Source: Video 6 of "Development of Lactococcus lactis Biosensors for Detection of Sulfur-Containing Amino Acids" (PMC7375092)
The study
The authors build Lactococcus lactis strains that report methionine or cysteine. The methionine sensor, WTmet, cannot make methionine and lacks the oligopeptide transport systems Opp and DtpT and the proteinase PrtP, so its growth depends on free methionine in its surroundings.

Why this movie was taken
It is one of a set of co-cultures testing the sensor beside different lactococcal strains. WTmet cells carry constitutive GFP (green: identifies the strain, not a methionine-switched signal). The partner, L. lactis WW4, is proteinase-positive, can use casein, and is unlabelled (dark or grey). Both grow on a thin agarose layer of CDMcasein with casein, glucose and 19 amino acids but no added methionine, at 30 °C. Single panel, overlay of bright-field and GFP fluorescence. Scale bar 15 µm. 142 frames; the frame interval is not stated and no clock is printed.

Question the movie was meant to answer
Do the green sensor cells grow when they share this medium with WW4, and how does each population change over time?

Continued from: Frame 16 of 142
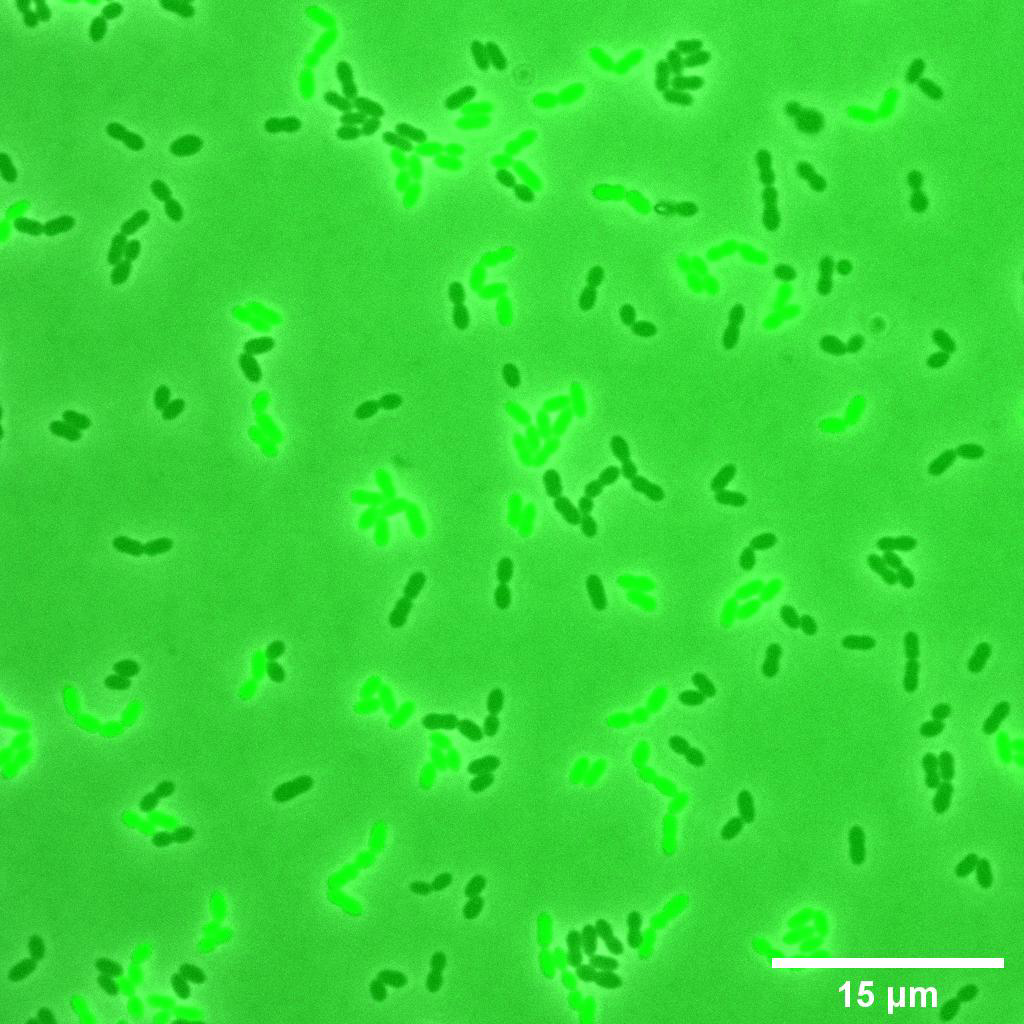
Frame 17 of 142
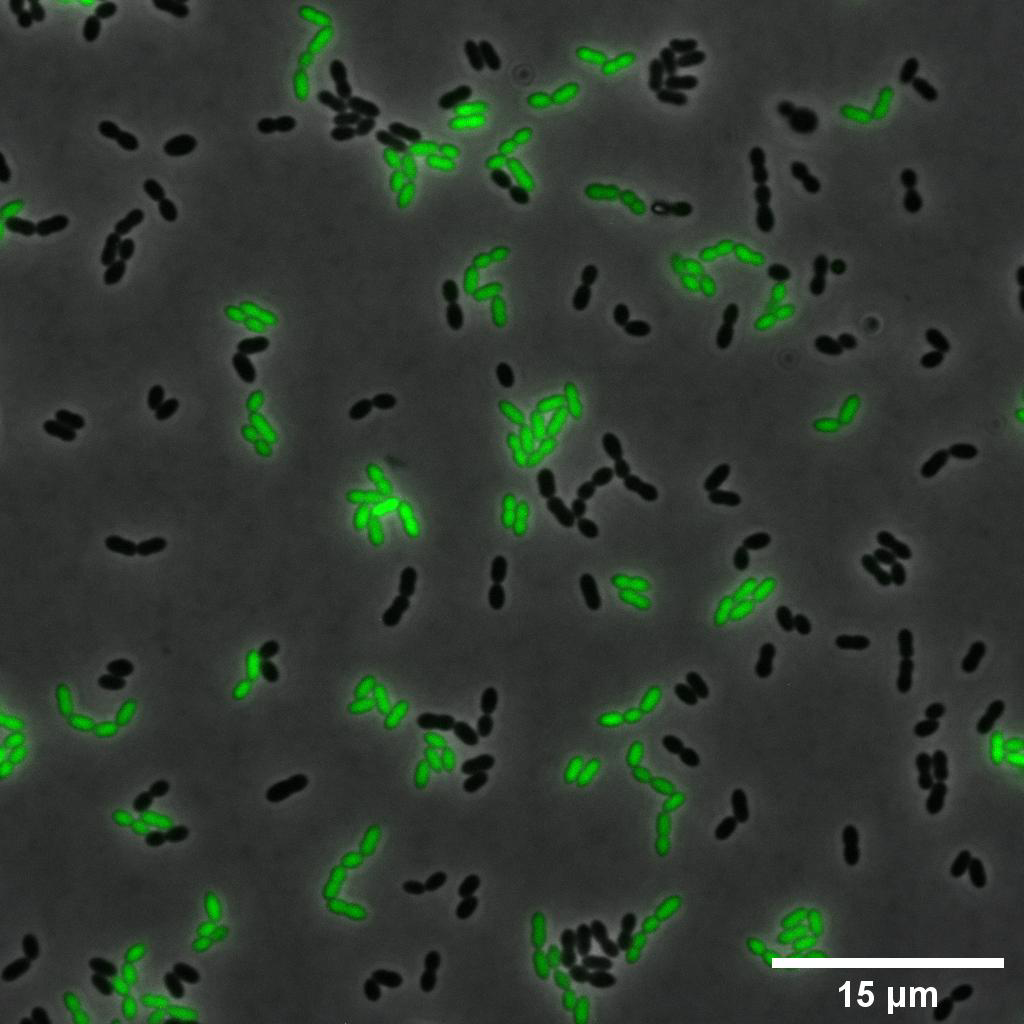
WW4 daughters make the only clear moves in this interval. Right of centre, a WW4 pair that was an open V has closed until its sisters lie side by side. In the compact WW4 cluster farther toward the right edge, the outer pair has swung round to lie nearly parallel with its neighbours. Both fit continued cutting of old septal wall, and most other junctions in both strains keep their angles, so separation remains abrupt and local.

With the glare gone, WTmet cells can be read again: the two sisters lying side by side just below the largest central WTmet group are each pinched at midcell. They are therefore preparing another division, though the pinches may predate this frame. This needs new protein and so methionine, but reserves or carry-over could still supply it. One cell in the flower-shaped WTmet group holds much more GFP than its relatives, probably reflecting expression or protein content rather than local methionine.

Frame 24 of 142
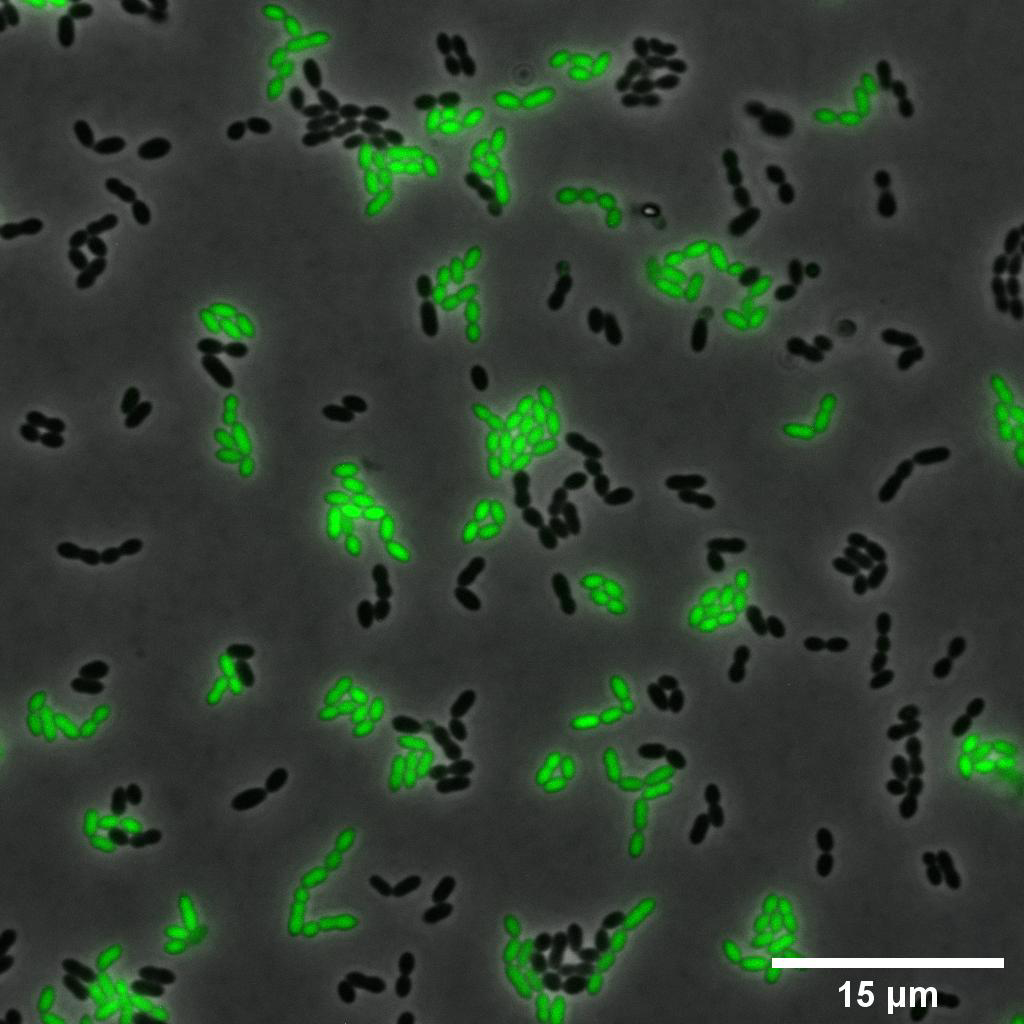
Both strains now complete real rounds of division and add cells, WTmet faster: its lineages gain about a third in area, WW4's somewhat over a tenth. The two pinched WTmet sisters below the largest central group become a compact quartet, as does an isolated side-by-side pair lower down, and the GFP-rich cell in the flower-shaped group divides, handing its GFP to two bright daughters. WW4 is dividing as well: a straight pair becomes a four-cell chain and a lone rod pinches into two. A few cells lag, including two undivided WTmet pairs and two single WW4 cells.

WTmet multiplies both near and away from WW4, so reserves, carry-over or evenly diffusing methionine remain possible.

The new finding is that a few WW4 cells lose their dark contrast, each while its sister or neighbours stay dark. One member of a pair right of centre in the upper field turns pale, another fades in the lower central group, and beside a refractile spot one sister shrinks to a ghost while the cell carrying the spot keeps a dark rim. The pale cells have probably lysed; the cell with the spot may still be alive. In lactic acid bacteria, lysis releases intracellular peptidases (PMC3738550), which could cut peptides outside cells, a plausible route for feeding methionine to WTmet, though not yet shown here.

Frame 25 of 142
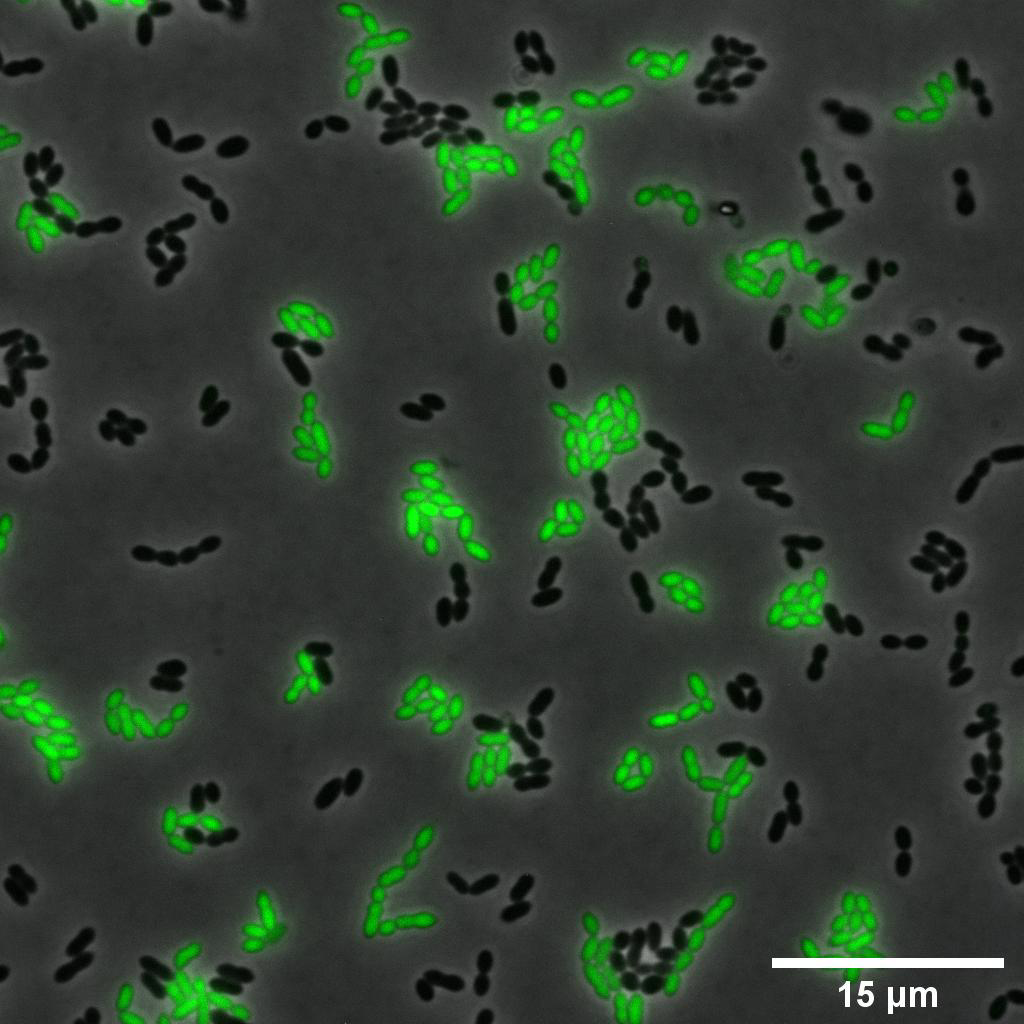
Both strains mostly rearrange cells from divisions already made, with little measurable new length. In the lower centre, one sister of a V-shaped WW4 pair swings inward, tightening the V. In the Y-shaped WTmet group nearby, two side-by-side daughters turn together by roughly 25° about their attachment. That fits a flexible remnant of old septal wall acting as a hinge, though pressure from growing neighbours could also turn them.

The fading WW4 cell in the lower central group is paler still, while its attached neighbours stay dark. Progressive loss of contrast in one cell strengthens the case for lysis over a change of focus. The material it lost could add to the methionine pool, but the WTmet cells touching it show no growth burst.

The field shifted by about 5 µm, so the mixed and WTmet clusters arriving at the left edge are not growth. They show WTmet has multiplied there too, leaving the methionine source unresolved.

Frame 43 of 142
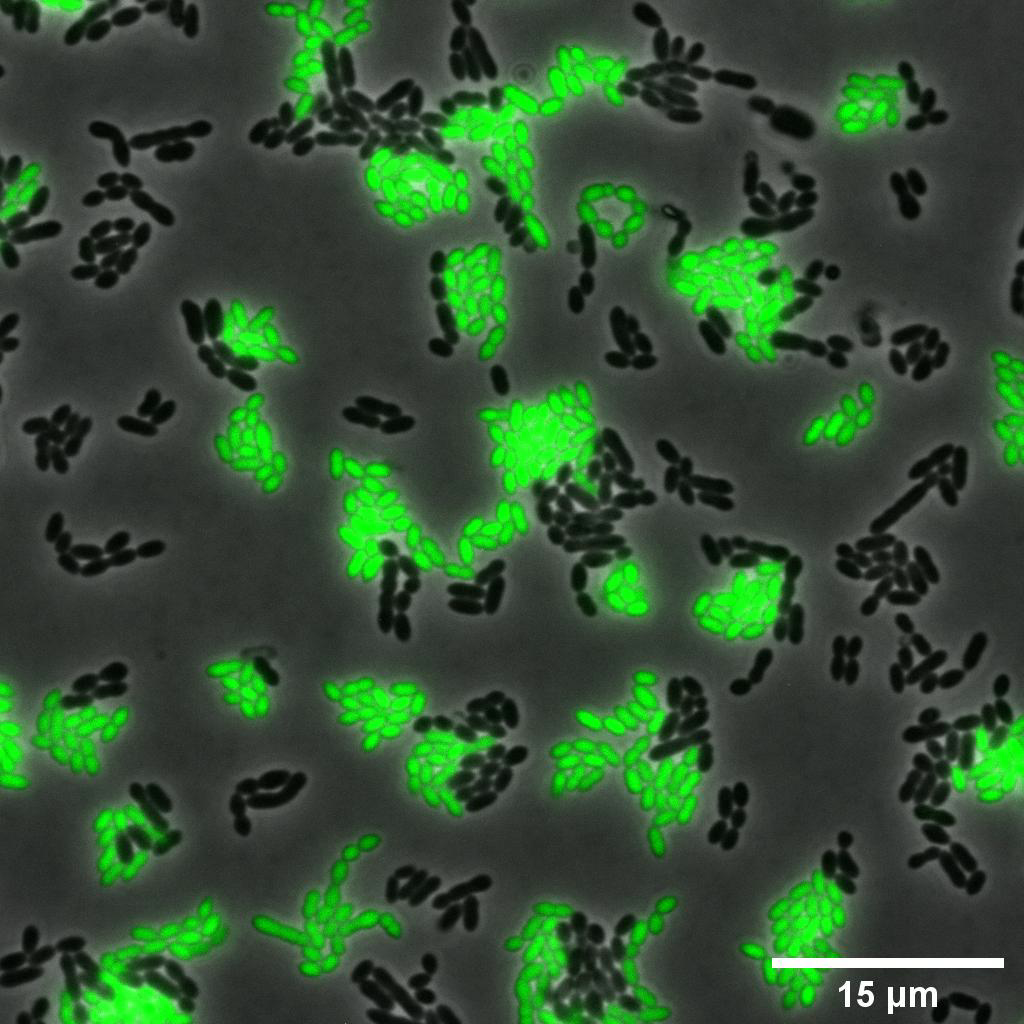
Both strains are now growing steadily, and most lineages have roughly doubled since the last note. The isolated WTmet quartet below the central group becomes a chain of about twice as many cells and meets a neighbouring WTmet cluster. A dim WTmet arc lengthens until its ends meet in a ring, and a bent WTmet group right of centre also roughly doubles without touching WW4. WW4 keeps pace: its loose chain below the central WTmet cluster becomes a dense patch. One lone WW4 cell neither elongates nor divides, so it is probably dormant or dead.

After several doublings, WTmet's internal reserves should be heavily diluted, so external methionine is now more likely. Similar growth near and far from WW4 fits a freely diffusing supply, but cannot separate WW4 release from traces in the medium.

Left of centre, one WW4 cell beside a WTmet group has faded to a ghost, probably another lysis. Elsewhere an older ghost stays small while its attached sister divides, supporting cell death over poor focus.

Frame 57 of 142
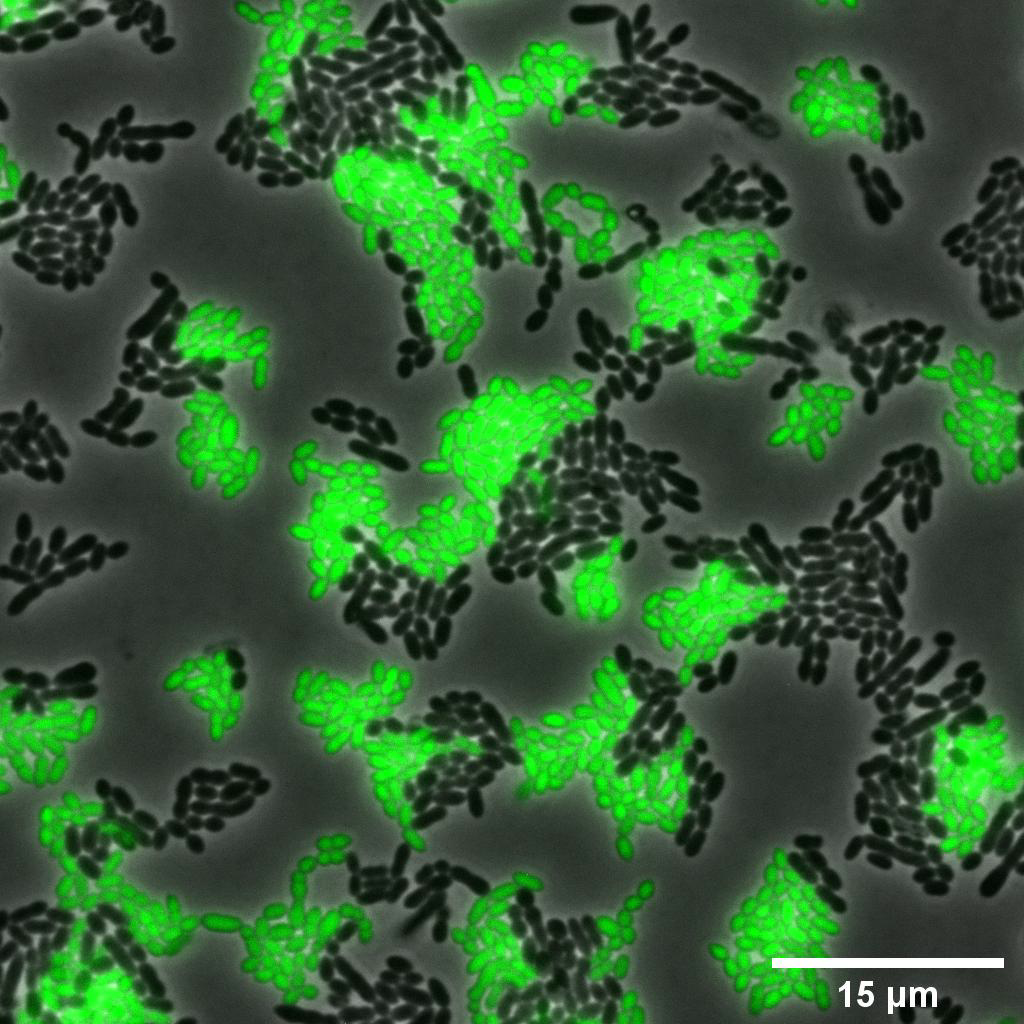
WW4 now slightly outpaces WTmet, reversing the early lead. Isolated WW4 groups grow by about 50–90% in area, WTmet groups by about 50–60%. WW4's patch beside the central WTmet group roughly doubles, partly by absorbing a neighbouring chain, and several clusters to the right fuse into a continuous sheet, as expected if its PrtP-dependent use of casein is now well established.

WTmet still grows steadily and rather evenly: a small isolated group right of centre and a small group in the left half beside a WW4 ghost each gain a little over half, while the ring flattens with modest growth. Methionine is therefore still reaching WTmet. It may limit WTmet more than WW4, but differences in cell physiology would look the same. Because the group beside the ghost does no better than the one without, lysed cells give no visible lasting local benefit, which favours a supply that is well mixed by diffusion.

Near the upper right, a swollen WW4 cell has collapsed to a pale outline, clear evidence of lysis, probably from wall failure. It may release methionine and peptidases. Growing colonies now meet and press together, bending the central WTmet group into a crescent, so space may begin to matter. The lone WW4 cell remains undivided.

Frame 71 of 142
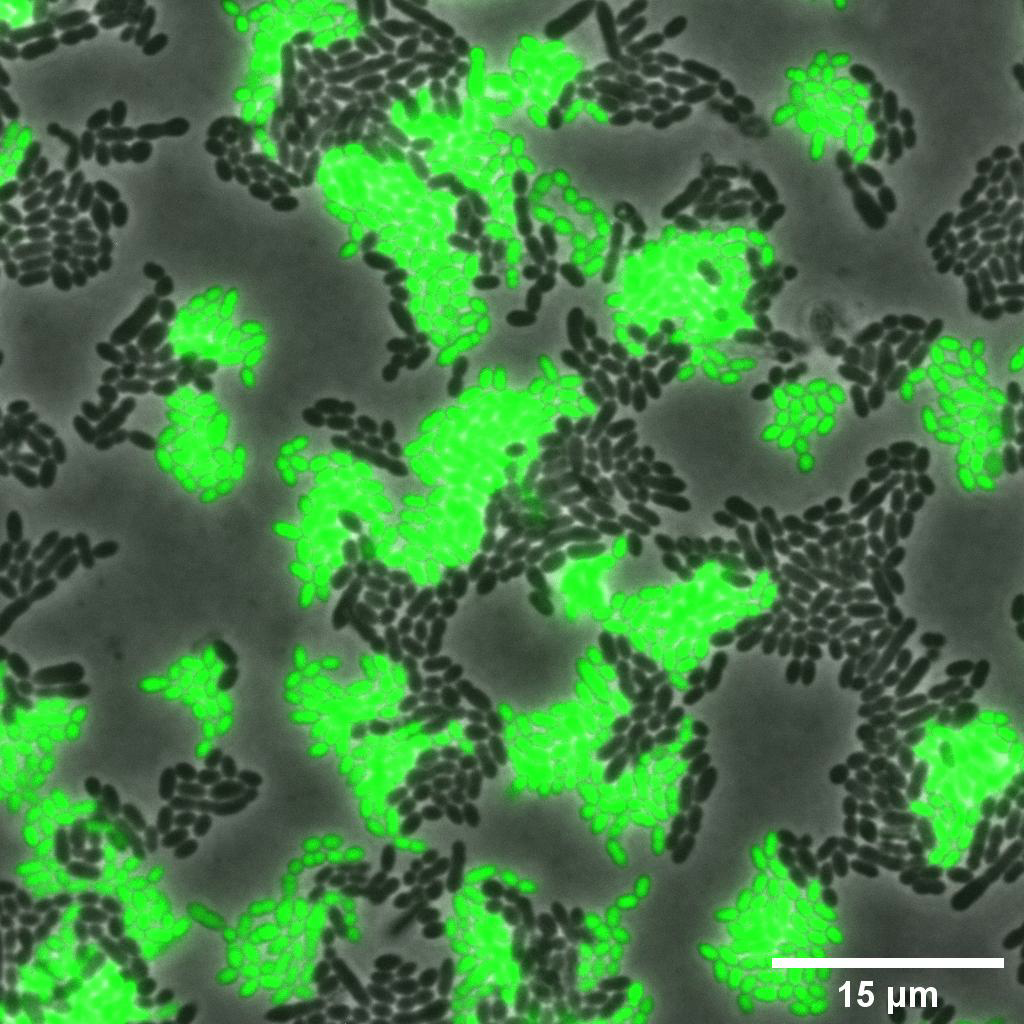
Growth slows in both strains, but WW4 stops enlarging first. Isolated WW4 groups gain only about 10–15% in area, nearly all of it early in the interval, and then hold still. WTmet groups keep expanding, by up to about 30%, although the gradually brightening image exaggerates some of that. WW4's short lead in growth rate is therefore over. Many cells look shorter and more tightly packed, as if divisions are finishing faster than cells elongate.

Because open agarose remains beside both strains, space does not explain the slowdown. WW4 stopping ahead of its methionine-dependent neighbour also argues against methionine as the main limit: WTmet can still obtain some after its likely supplier has nearly ceased to grow. Lactic acid build-up or exhaustion of a shared nutrient is more likely, with WW4 perhaps the more sensitive strain.

The notch in the central WTmet crescent largely fills, two neighbouring groups below it fuse, and the small isolated group in the left half gains about as much as the others. Where one WTmet group is hemmed in by WW4, its cells blur together and brighten, probably because pressure forces them into a second layer rather than raising GFP expression. WW4 patches below the crescent join, while the lone WW4 cell remains undivided and older ghosts become more diffuse.

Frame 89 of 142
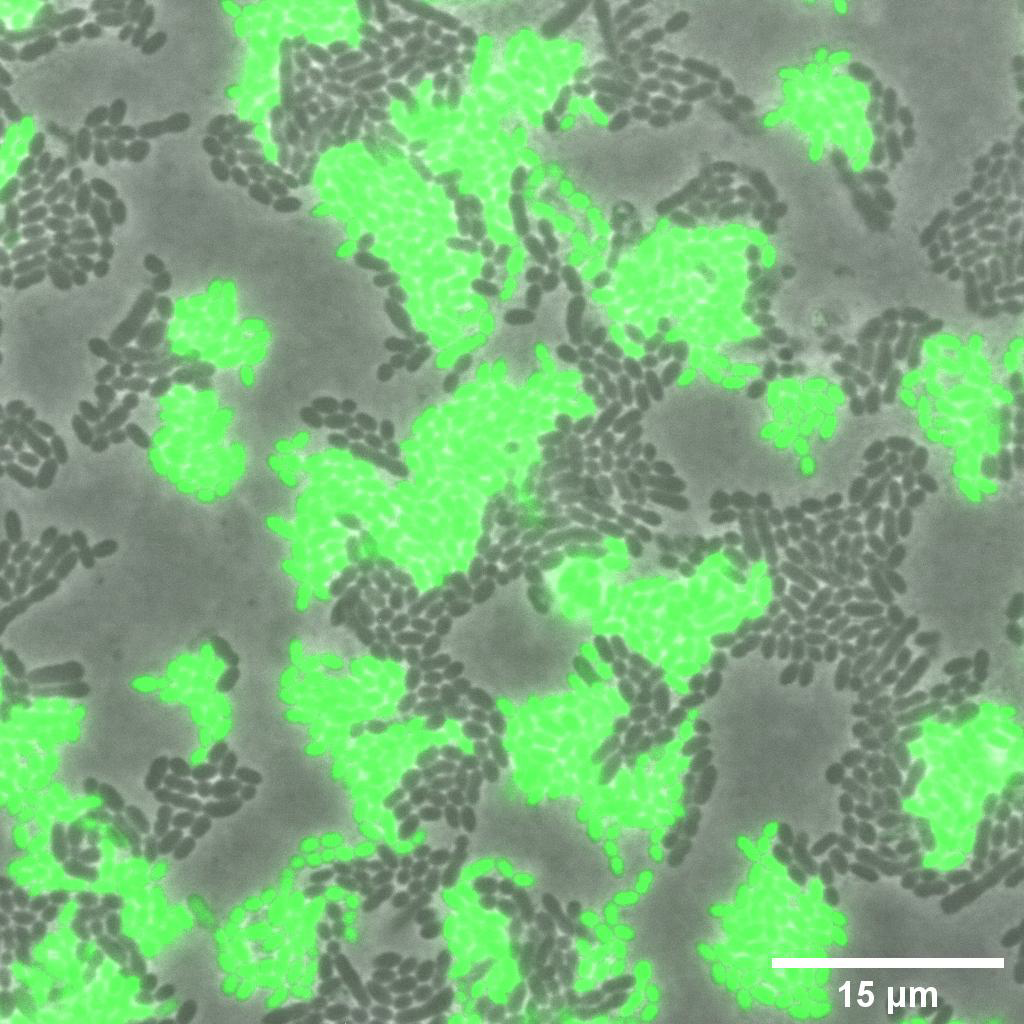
Both strains are nearing growth arrest, extending the slowdown already under way. WW4 has almost the same cell arrangement as before: the right-hand sheet and isolated chains gain few, if any, cells, although its patch beneath the ring pushes up slightly to meet a neighbouring WW4 chain. WTmet groups spread only slightly at their margins, and the small isolated groups gain little.

The arrest includes WW4, which should obtain methionine from casein, and colonies bordering open agarose, so neither WTmet's methionine supply nor space fully explains it. In lactococci, lactic acid build-up or exhausted glucose commonly stops growth, and one of these is probably acting here, though the frames show neither pH nor sugar. A lingering methionine shortage in WTmet would now be masked, because its sensor readout is growth.

The gradual brightening affects agarose and both strains alike, so WW4's paleness is not mass lysis, and the fuller WTmet outlines partly reflect glare rather than added biomass or GFP induction.

